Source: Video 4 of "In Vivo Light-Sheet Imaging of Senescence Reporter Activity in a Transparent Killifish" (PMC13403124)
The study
A protocol for imaging living, anesthetized African turquoise killifish (Nothobranchius furzeri) by light-sheet microscopy. The line lacks body pigment cells and carries a GFP reporter driven by cdkn1a (p21), a gene linked to senescence. Between fluorescence acquisitions the authors check the animal's vital parameters (heartbeat, blood flow, gill movements).

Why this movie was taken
It documents the state of one fish, 17 days post-hatching, during a session. The fish is attached by its caudal fin tip to a support and submerged in tricaine anesthetic; the protocol sets the chamber to 26 °C. It is a single lateral view from the microscope's integrated overview camera, in greyscale; no fluorescent marker is shown. The caption does not restate the genotype; the protocol uses the p21 reporter line. The recording was made by filming the system monitor with a smartphone, so a mouse cursor and screen texture are visible, and shifts of the whole picture may come from the phone. No clock or scale bar is visible; frame interval and scale are not stated.

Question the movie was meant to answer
Does any part of the anesthetized fish move during imaging, and if so where, and with what pattern over time?

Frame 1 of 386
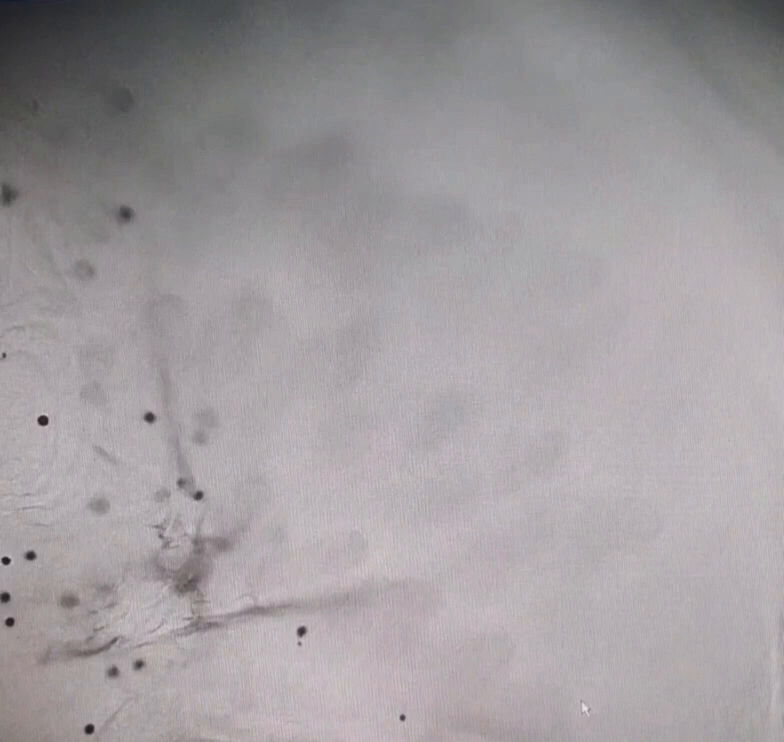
The system is a living killifish, 17 days post-hatching, held by its tail fin tip in tricaine. Tricaine blocks voltage-gated sodium channels, quieting nerves and the skeletal muscle they drive, so the fish should not swim. Two pumps normally persist under suitable anesthesia. The heart beats from its own pacemaker cells and drives blood through the gills and body, whereas gill ventilation depends on hindbrain rhythm and cranial nerves working the jaw and opercular muscles, so it slows as anesthesia deepens. The movie asks which of these, if any, still moves tissue during imaging; it does not report p21 activity.

The tissue is translucent, as expected of a line lacking body pigment cells. A surface layer carries fine nested ridges, probably scale relief, round dark bodies, a long fold and a creased junction. Beyond the junction, soft rounded lobes fan out in rows toward a faint curved margin. Their shared direction and regular spacing suggest gill filaments seen out of focus through a transparent operculum, whose free edge the margin may be; this is a probable reading, not a certain one. The dark bodies could be residual pigment, bubbles or particles. No heart chamber or vessel is identifiable, and one still frame cannot establish heartbeat, flow or breathing.

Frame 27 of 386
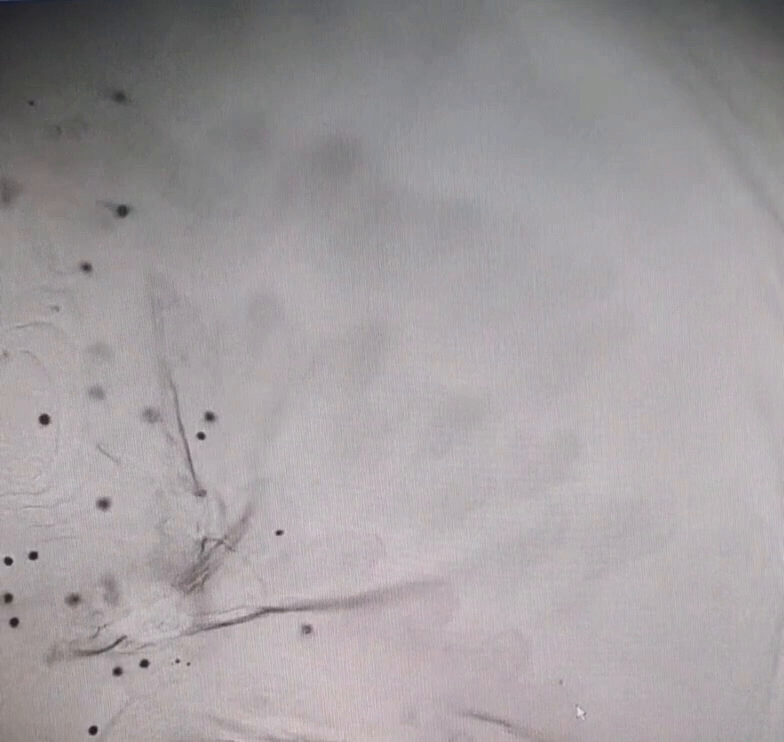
The region makes a slow movement, and it probably is the outward half of a breathing stroke. From about frame 15 the soft lobes slide toward their tips by nearly half a lobe's width, while the round bodies on the overlying skin slide the same way by only about half as much, and the monitor cursor does not follow. The long fold and the pair of bodies beside it sharpen at the same time, so the surface also changes depth. Separate layers travelling different distances suggest tissue being moved, as when the operculum and gill arches swing together during ventilation.

Refocusing by the operator could sharpen one level and blur another, but it would not readily move the lobes twice as far as the skin above them; one movement alone does not exclude it. The round bodies stay beside their neighbours, so they ride on or in the skin and are not cells carried in blood. The junction resolves into fine crossing strands, whose identity stays open. No heart has been identified, so its activity cannot be judged.

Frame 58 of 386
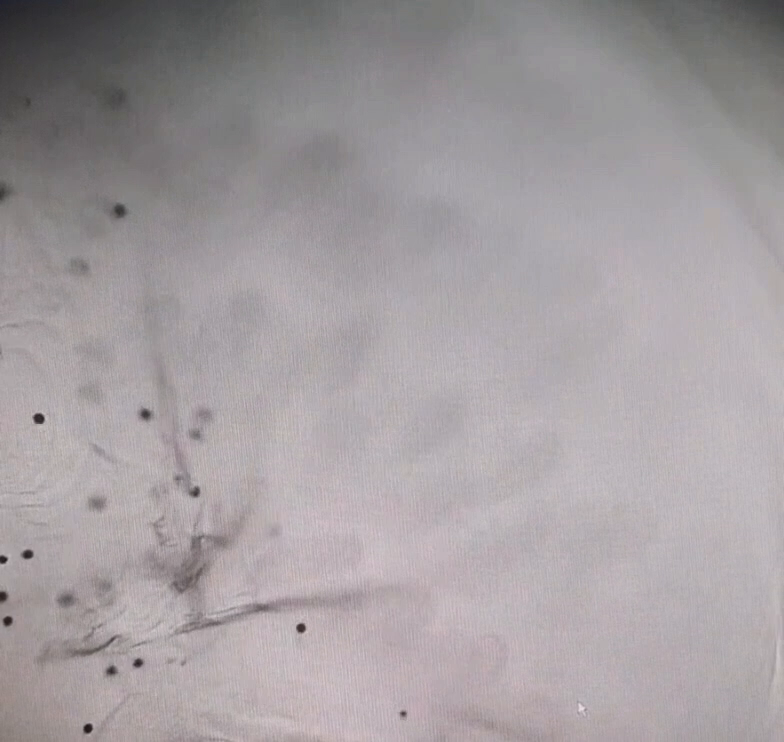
The gill region holds its displaced position until about frame 48 and then swings back, completing its first stroke. The lobes lead: they are halfway back by about frame 50, while the round bodies on the skin reach halfway only near frame 55. The fold and the pair beside it blur again as the surface returns to its starting depth, and the body across the fold sharpens.

A lead of about five frames between two layers is hard to get from turning a focus control, which shifts every layer at once. It fits gill arches and an opercular wall being moved by different muscles, or one dragging the other, though which is only a guess. The way back is quicker than the way out. Such a stroke would mean that tricaine has not silenced the ventilatory nerves and muscles, even though no swimming twitch is seen. The bodies keep their neighbours throughout, so they belong to the moving surface. The heart remains unidentified.

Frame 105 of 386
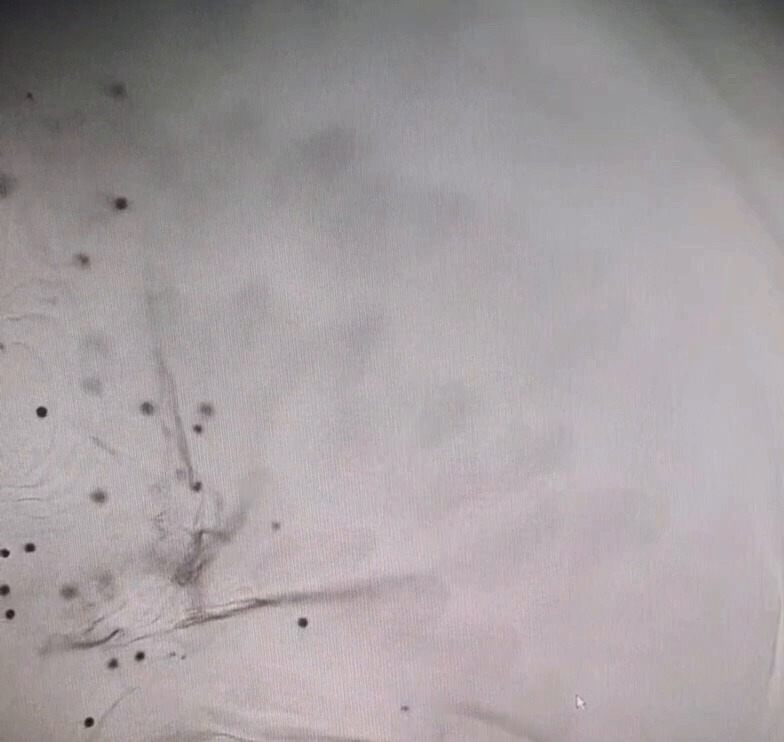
The gill region rests between strokes and then starts a second one. From about frame 66 to 97 the lobes, fold, junction strands and round bodies hold their places with no twitch or fast pulsing, a pause of some thirty frames. From about frame 98 the lobes and the skin move off again in the same direction as before, and by frame 105 both are roughly halfway out. The fold and the pair of bodies beside it sharpen with them.

The repeat, after a pause and along the same path, favours a rhythm over a single adjustment of the mount. It fits intermittent gill ventilation, in which the hindbrain generator keeps firing but slowly; slowed opercular movement is a recognised effect of deepening anesthesia in other fish (PMC8225024, PMC11458748). The upward shift of the whole picture is shared by the cursor and comes from the phone, but the movement toward the lobes' tips is not. Heartbeat and blood flow cannot be judged here.

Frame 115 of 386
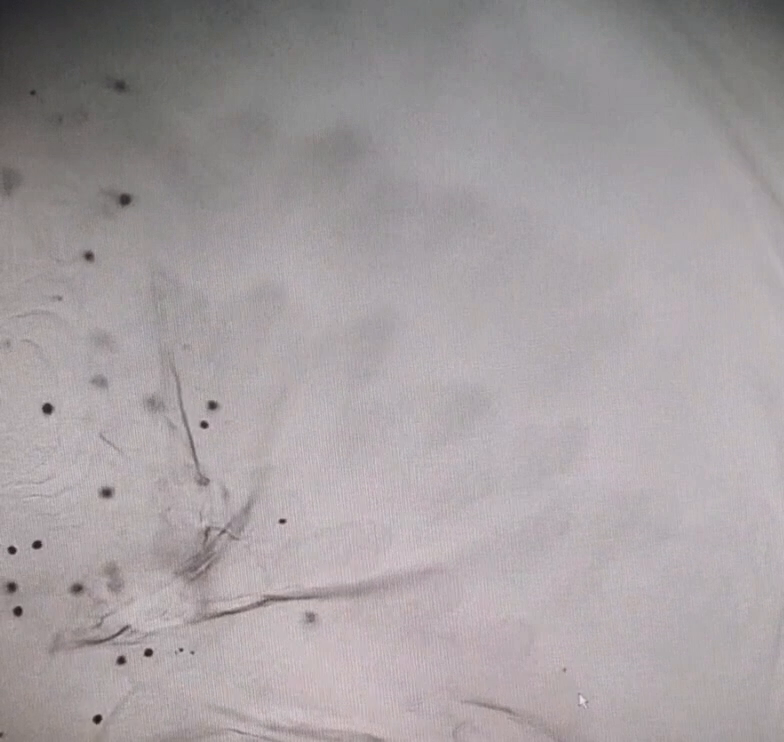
The gill region completes the outward half of its second stroke. The lobes slide on toward their tips and by frame 115 are close to their earlier farthest position, again having moved about twice as far as the round bodies on the skin. The fold, its neighbouring pair, the junction strands and the small body past them sharpen together as the surface reaches the same depth as in the first stroke, while the body below the thin band blurs.

This return to one end point is what a jointed structure such as the operculum would do between its two limits. The movie does not show whether this limit is the open or the closed one, because the single view gives no reference for the direction along the line of sight. The crisp junction shows strands crossing at angles, which suggests folded membrane or connective tissue; this is a guess. The round bodies keep their neighbours and so travel with the surface. Heartbeat remains untested.

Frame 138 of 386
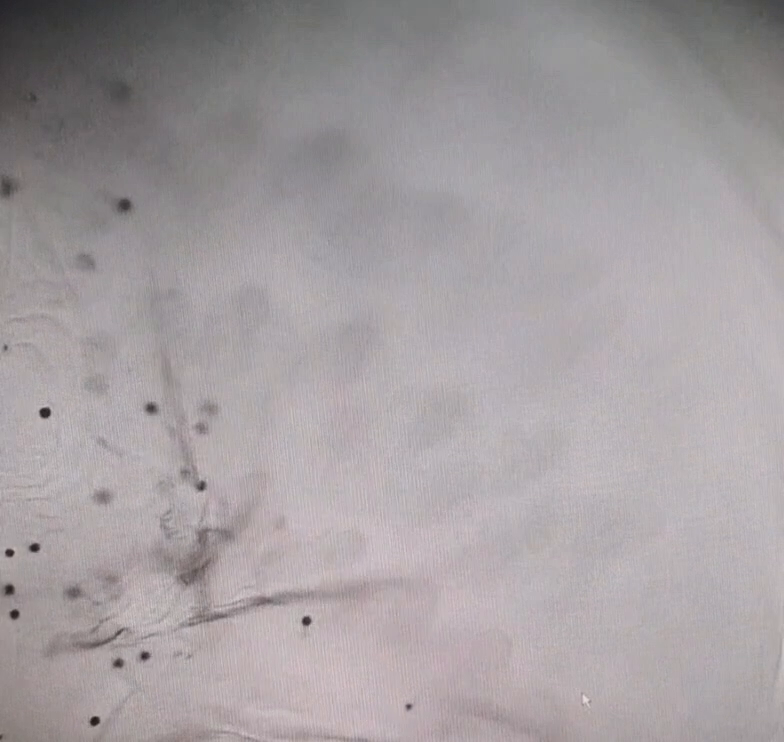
The gill region holds its displaced position until about frame 127 and then swings back, ending the second stroke. The lobes again lead, halfway back by about frame 132, and the skin bodies follow about four frames later. On the way back the lobes bend slightly off the line they took on the way out before settling. A different outward and return path fits soft tissue being pulled and released, and does not fit a focus control turned back and forth.

The fold, its pair and the strands blur, while the body across the fold, one at the fold's lower end and the one below the thin band sharpen, which shows the surface returning to its resting depth. A small comb-like fringe beside the junction now comes into focus. It travels with the skin and does not beat on its own, so it is probably a surface wrinkle or margin and not part of the gill. The rapid swing back after a sustained hold resembles one ventilatory beat of a slowly breathing fish.

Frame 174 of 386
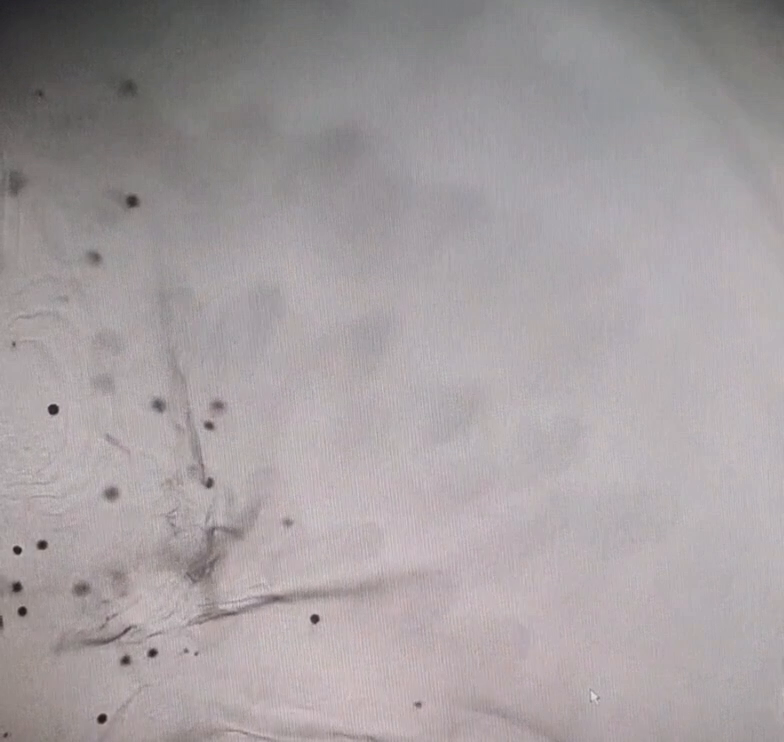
The gill region passes through its second pause and begins a third stroke. The lobes settle at their resting end by about frame 146, then creep slowly back toward their tips, and from about frame 168 the whole region speeds up. By frame 174 the third outward swing is under way, and the fold, its neighbouring pair and the small body past the junction are regaining sharpness.

The slow creep before the swing could be elastic recoil of arches and opercular wall, or weak muscle tone building before the main contraction; the movie cannot separate these. The comb-like fringe keeps its branches and moves only with the skin, so it is still best read as a passive margin. The skin bodies keep their neighbours as they ride along, which again argues against cells in blood. No fast beat is visible during the pause. The lobes lie too far out of focus to show blood moving inside them, so circulation remains untested.

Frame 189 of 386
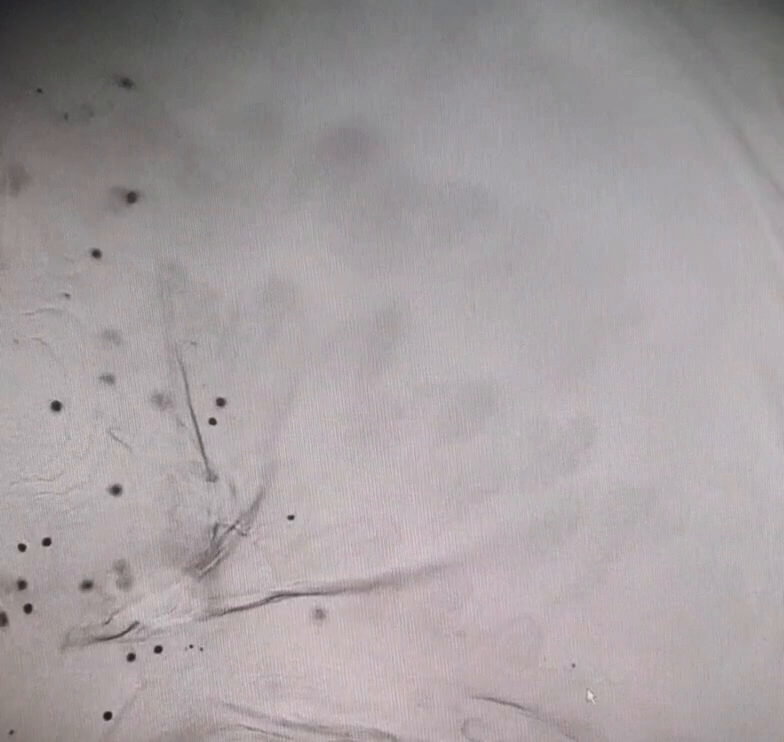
The gill region finishes the outward half of its third stroke. The lobes pass halfway at about frame 178 and reach their farthest position near frame 189, while the skin bodies slide less far in the same direction. The fold, its neighbouring pair and the small body past the junction sharpen as the surface reaches the same end depth as in the earlier strokes, and the bodies at the fold's lower end and below the thin band fade.

Three swings to the same limit now make a rhythm more likely than chance displacement of the mount. This is what breathing movements would look like from the side, with gill filaments and the skin over them carried together by the arches and operculum. The junction resolves into crossing strands continuous with a faint curved band, which looks like a creased sheet such as fold of skin or membrane. The round bodies are compact discs without visible processes, so pigment cells with gathered granules, bubbles and adherent particles all remain possible.

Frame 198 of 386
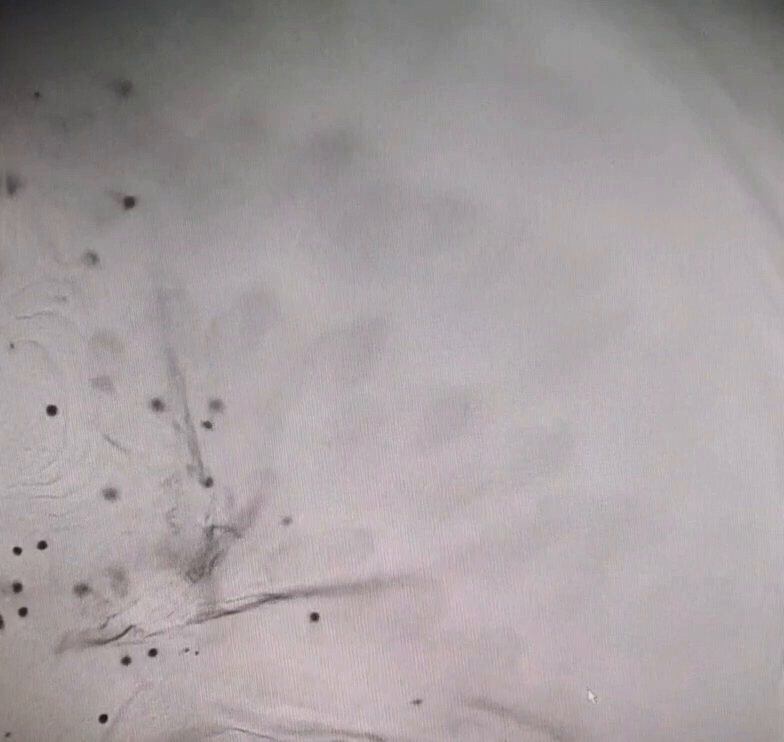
The gill region is swinging back, and the gill lobes are ahead of the skin that covers them. They leave the displaced position soon after frame 190 and are halfway back by about frame 196. At frame 198 they have covered roughly three-quarters of their return, whereas the round bodies on the skin have covered a little under half. The cursor stays put, so the phone is not responsible.

This third return repeats the order of the first two. It suggests that the arches carrying the filaments begin to move before the opercular surface follows, either because separate muscles act on them or because the thin wall is drawn after them; the cause is a guess. The fold, junction strands and small body past them blur as the surface changes depth. The pair beside the fold separates, its upper member blurring before the lower, so the bodies sit at several levels of the curved surface. No blood flow or heart can be identified.

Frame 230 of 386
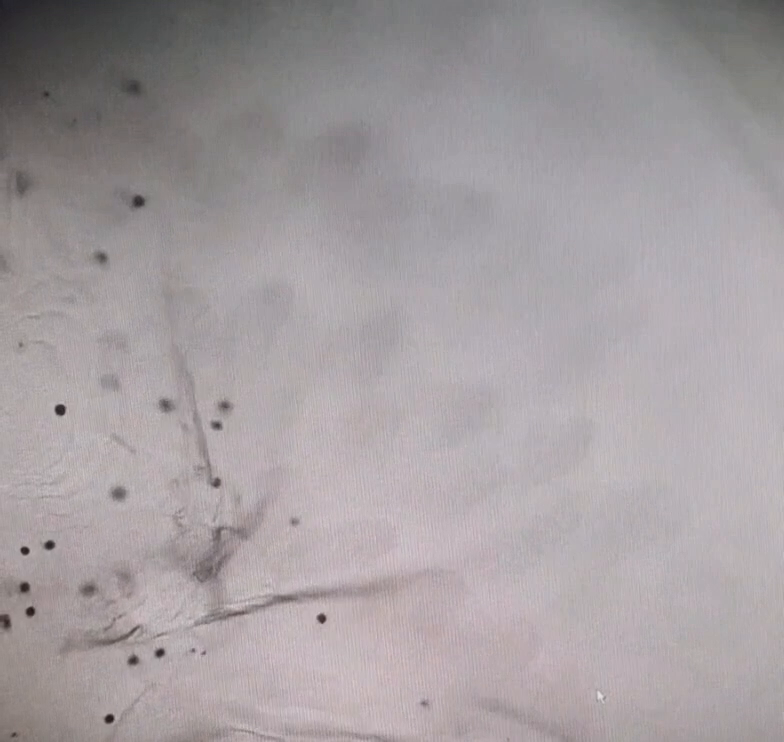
The gill region completes its third return, pauses and starts a fourth stroke. The lobes overshoot their resting place at about frame 203 and ease back over the next frames, a recoil expected of soft tissue released from a pull. They and the skin then stay nearly still until about frame 219. From then on both move out again, and at frame 230 the lobes are about halfway through their outward swing.

The pause is shorter than the earlier ones, so the rhythm is not strictly even. Uneven spacing would fit a depressed or intermittent hindbrain drive under tricaine, but three pauses are too few to say more. During the pause the fringe beside the junction is crisp and shows no beat of its own. At rest both members of the pair beside the fold blur and a tiny speck shows under the body below the thin band; all of this reverses as the surface moves, as expected for objects fixed to it. Heartbeat and circulation remain untested.

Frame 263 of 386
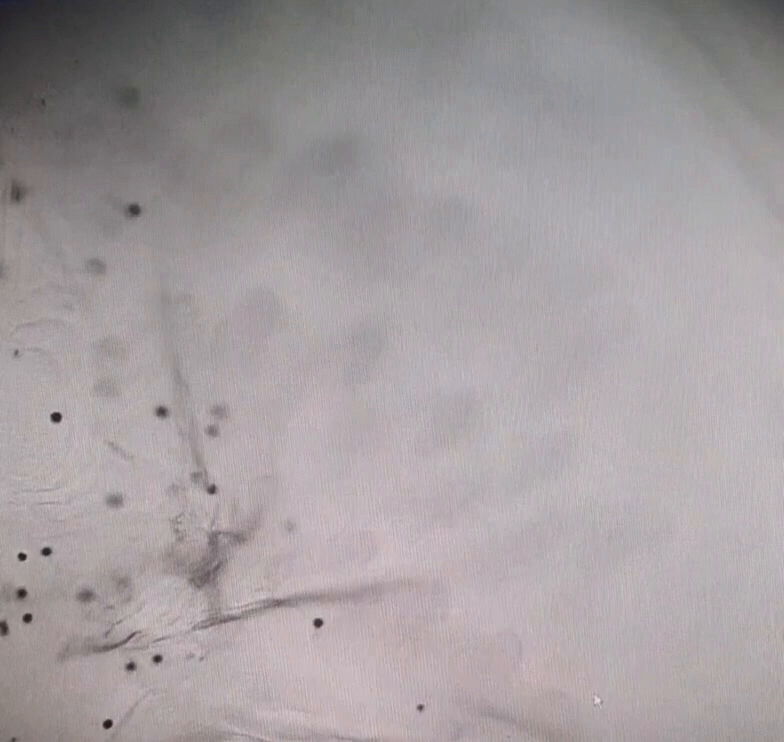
The gill region goes through most of a fourth stroke. The lobes reach their farthest position at about frame 243 to 249 and stay there until about frame 252, while the skin bodies keep drifting slightly further in the same direction until about frame 251. The region then swings back: the lobes are halfway by about frame 256 and the skin by about frame 259. At frame 263 the lobes are nearly back at rest.

The order is the same as in the previous strokes, with lobes ahead of skin on the return, though this time by only two or three frames. A repeated lead of this kind points to coupled but separate moving parts, as gill arches and operculum are. The fold and pair sharpen and fade with the swing, and the fringe returns in its old place. Part of the final downward slide of the picture is shared by the cursor and comes from the phone. No heart or vessel is identifiable, so circulation remains untested.

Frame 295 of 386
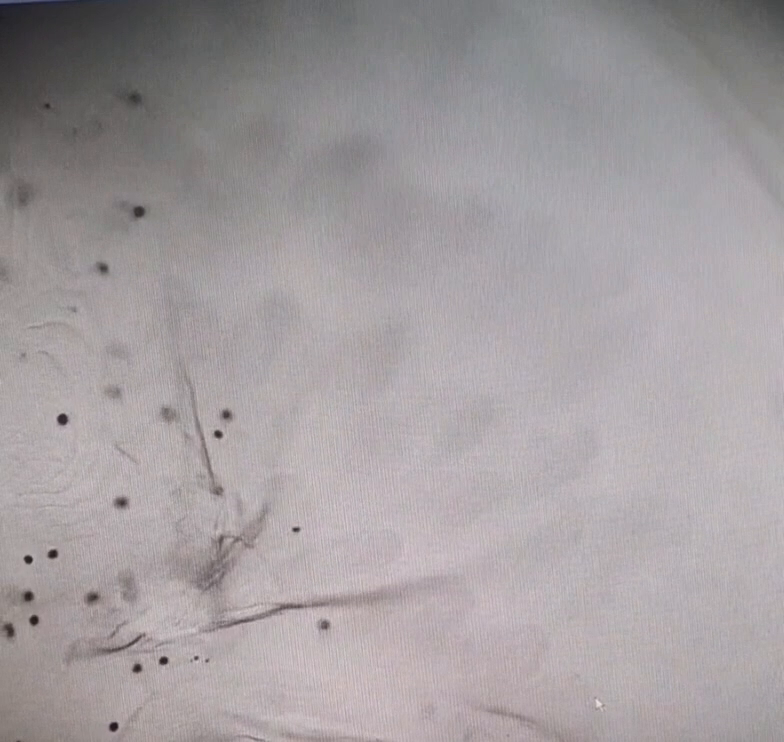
The gill region rests again and then swings out for a fifth time. From about frame 265 to 285 the lobes and skin bodies stay close to their resting places, with no twitch or fast pulsing. The next stroke begins near frame 286; by frame 295 the lobes and the skin have both passed about halfway, moving together on the way out. The fold regains its thin edge, its neighbouring pair and the small body past the junction sharpen, and the fringe and the bodies at the fold's lower end and below the thin band fade.

The cursor barely moves, so this is not the phone. On the way out the two layers keep in step, which contrasts with the lead of the lobes on the way back. That asymmetry may mean that one half of the cycle is driven by muscle acting on the whole gill cover and the other by recoil or by separate arch muscles; the movie does not show which. Heartbeat and blood flow remain untested.

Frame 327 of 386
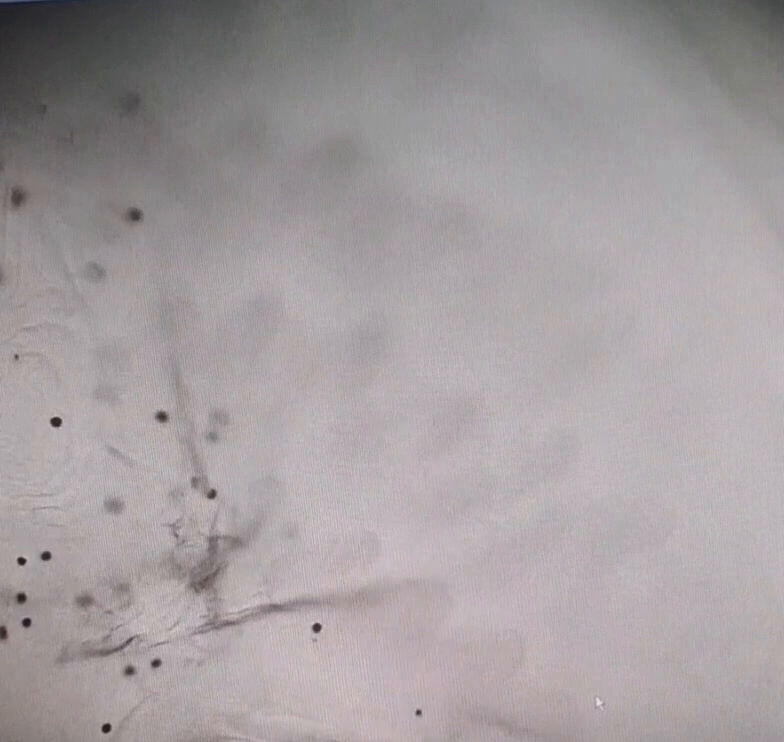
The gill region completes a fifth stroke. The lobes reach their farthest position at about frame 305 and start to ease back, while the skin bodies drift on until about frame 313. The main return is quick: the lobes are halfway back by about frame 317 and the skin by about frame 322, after which the lobes briefly overshoot their resting place. This is the fifth return in which the lobes move first.

Five strokes with the same path, limits and order make ventilation the most likely cause. The outward half-points lie about 55 to 85 frames apart, so the rhythm is slow relative to the time taken by one swing and somewhat uneven. At the far limit a tiny speck shows beyond the thin band and keeps its place among its neighbours, so it is not carried by flow. As the surface returns, the feature at the fold's lower end separates into a crisp body and a blurred neighbour at another level. Heartbeat and circulation remain untested.

